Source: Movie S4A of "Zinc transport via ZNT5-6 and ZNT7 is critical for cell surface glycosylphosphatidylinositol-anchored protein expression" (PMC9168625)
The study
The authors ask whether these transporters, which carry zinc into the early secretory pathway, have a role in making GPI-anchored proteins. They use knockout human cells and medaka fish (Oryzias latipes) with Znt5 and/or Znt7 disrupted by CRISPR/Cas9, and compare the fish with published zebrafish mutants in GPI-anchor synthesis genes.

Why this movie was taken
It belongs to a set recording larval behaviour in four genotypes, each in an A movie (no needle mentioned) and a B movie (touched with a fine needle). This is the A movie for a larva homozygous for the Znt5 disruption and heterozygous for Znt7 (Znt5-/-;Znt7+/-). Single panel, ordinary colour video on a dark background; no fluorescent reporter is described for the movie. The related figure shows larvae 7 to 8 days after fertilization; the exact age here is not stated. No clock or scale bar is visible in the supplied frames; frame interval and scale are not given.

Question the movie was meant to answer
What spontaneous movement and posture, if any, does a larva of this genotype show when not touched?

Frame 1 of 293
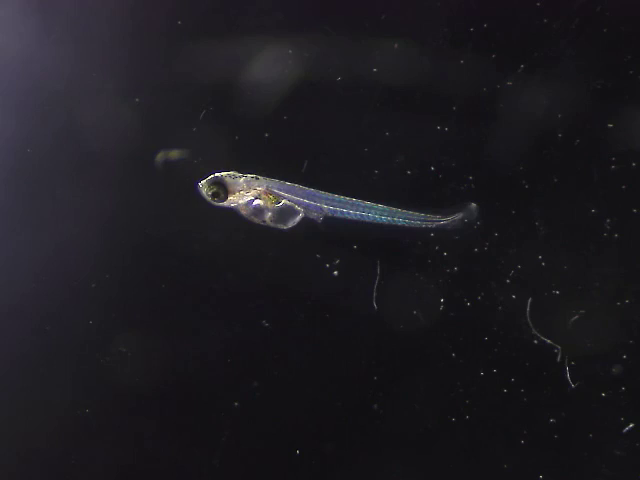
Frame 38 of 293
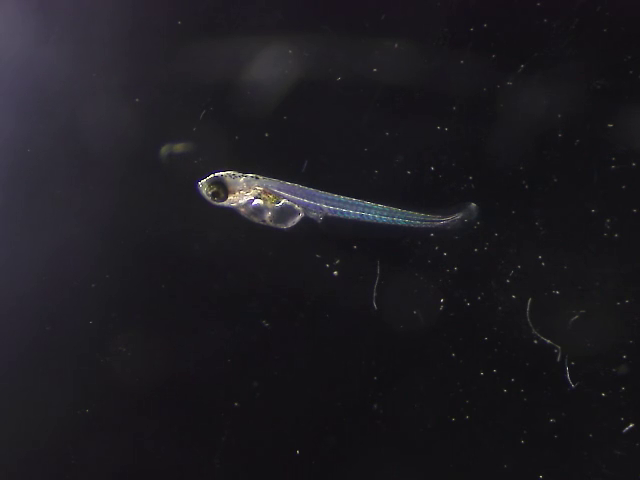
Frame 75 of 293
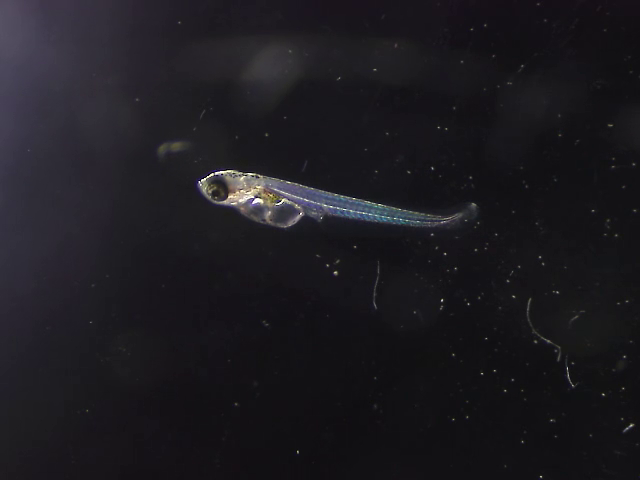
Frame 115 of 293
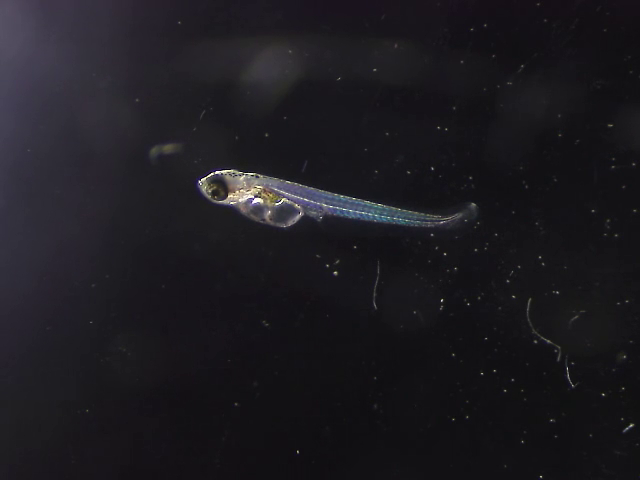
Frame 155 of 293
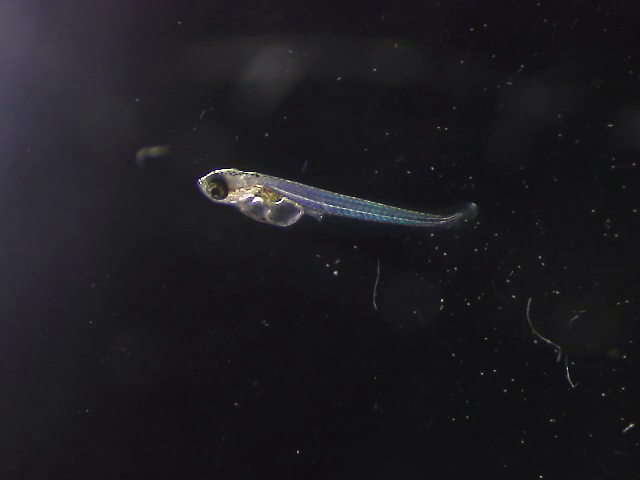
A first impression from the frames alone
Lying on the side without righting, together with a silent trunk. Seen: the flank faces the camera in every sheet frame, and no bend, turn or roll occurs. Established: resting fish larvae normally hold the back up through vestibular reflexes, fins and buoyancy. Inference: a pause explains the missing swimming but not the missing righting, so postural control and trunk drive may both be deficient with no Znt5 and one intact Znt7 copy. One short recording of one larva cannot assign a cause, and side-lying depends on a top-down camera, as in the related movies.

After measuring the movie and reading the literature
Side-lying still larva, but one fin may move
A fish larva lacking one zinc transporter and half of another lies on its side with a still trunk, as the authors already report, although a stripe that may be a pectoral fin flashes on and off.

The cause cannot be tested from these movies: there is one mutant larva, and no recording of muscle, nerve, ear or buoyancy.

The observation itself is real. In one of one larva the flank faces the camera throughout and the trunk does not bend. The only whole-body change is a smooth pivot of a little over one degree, while the debris beneath keeps its place. That looks passive. The file holds only about 88 distinct images, so brief movements could be missed.

The comparison supports a view from above. In four of four control movies the larvae present their backs, with a modest roll in one, including during rests. A change detector registers movement in a third to two thirds of control frames and none here, although this movie's largest value lies just under the threshold. In the touched movie, probably the same animal, the needle pushes the tail and the body pivots stiffly by a few degrees and stays there. That is a second recording, not a second animal.

None of this is new. The source paper describes a 'motionless side-lying phenotype after hatching' for this genotype, citing this movie and Fig. 6D, and absence of a touch response in Fig. 6I. The authors link it by analogy to zebrafish mutants in GPI-anchor synthesis.

The first reader's interpretation is partly supported. A pause does not by itself explain side-lying, because paused controls are not on their sides. But two deficits are not required: a larva that cannot use its trunk may simply topple. This is inference. Sickness, abnormal buoyancy or a balance defect remain possible.

One detail may qualify the word 'motionless'. A thin bright stripe rising from the base of the pectoral fin appears in 22 of 88 distinct images, from frame 68 on, and in at most one image in each of six windows elsewhere. It can be seen in unprocessed crops. Several measurements weigh against a firm reading. I chose that window after seeing the signal. An unrestricted search found more frequent flicker along the head rim, with some at the throat and gut. The touched movie shows only a weak, broader patch near the fin base, and its strongest flicker lies on the back edge. The fin window has no strong rhythm. Fin movement is therefore likely but unproven, and retained motor output restricted to the fin is a suggestion only.

Faster video of several genotyped siblings, counting fin beats, righting and responses to direct muscle stimulation, would settle it. The supplied finding is confirmed but already reported, and scores low.

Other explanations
1) Separate posture and trunk-drive defects, as the first reader proposed: about 15%; nothing in the movie isolates a postural fault.
2) General sickness, heart failure, weakness or abnormal buoyancy: about 20%; clear abdominal compartments are seen but unidentified, no heart rate could be measured, and the paper's text gives no survival data for this genotype in the passages read.
3) Horizontal camera or larva placed on its side: about 5%; controls are seen from the back and debris stays put. Placement before filming cannot be excluded, but no righting follows in either movie.
4) For the stripe only, an optical, resampling or compression artefact: about 30%. For: head-rim, throat and gut flicker and a post hoc window. Against: it is visible in unregistered raw crops, is not on a permanent edge, and keeps one place and shape.

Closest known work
Nearest: PMC9168625 (opened in excerpts; the source), same genotype, movie and side-lying phenotype. Nothing of the supplied finding is left as new; only the possible fin movement is unmentioned in the passages read. PMC10113262 (opened in part): same group's double mutants do not hatch and are hypopigmented; behaviour of this genotype not found there. PMC11712426 (opened in part): human SLC30A5 in-frame deletion with severe neonatal hypotonia; similar weakness, different species and allele. PMC4360185 (opened in part): zebrafish otolith tethering and balance; no zinc transporter. Not opened: PMC8110774 (SLC30A5 loss, perinatal cardiomyopathy), PMC7569840 (PGAP3 zebrafish model). The zebrafish Pigu and Pigk papers were not found in the searches.

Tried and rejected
Windowed phase correlation missed the real pivot; replaced by edge profiles and rigid registration. Heartbeat or gill rhythm by periodogram: unresolved. Slow peaks at 0.012-0.024 per frame occur in the trunk (power 0.45) as well as the opercle window (0.59), so drift across the pixel grid is likely but was not tested; real slow gill movement is not excluded. Fin window itself has no strong rhythm (power 0.17). Trunk colour change follows a small global change. Registration residual grows from 1.8 to about 3.1, so alignment is imperfect. Segmentation tracked the needle in S1B and failed once the fish left S1A. The longest still run in S1A (97 frames) falls at least partly while the fish is out of view, so I no longer count it as a rest.

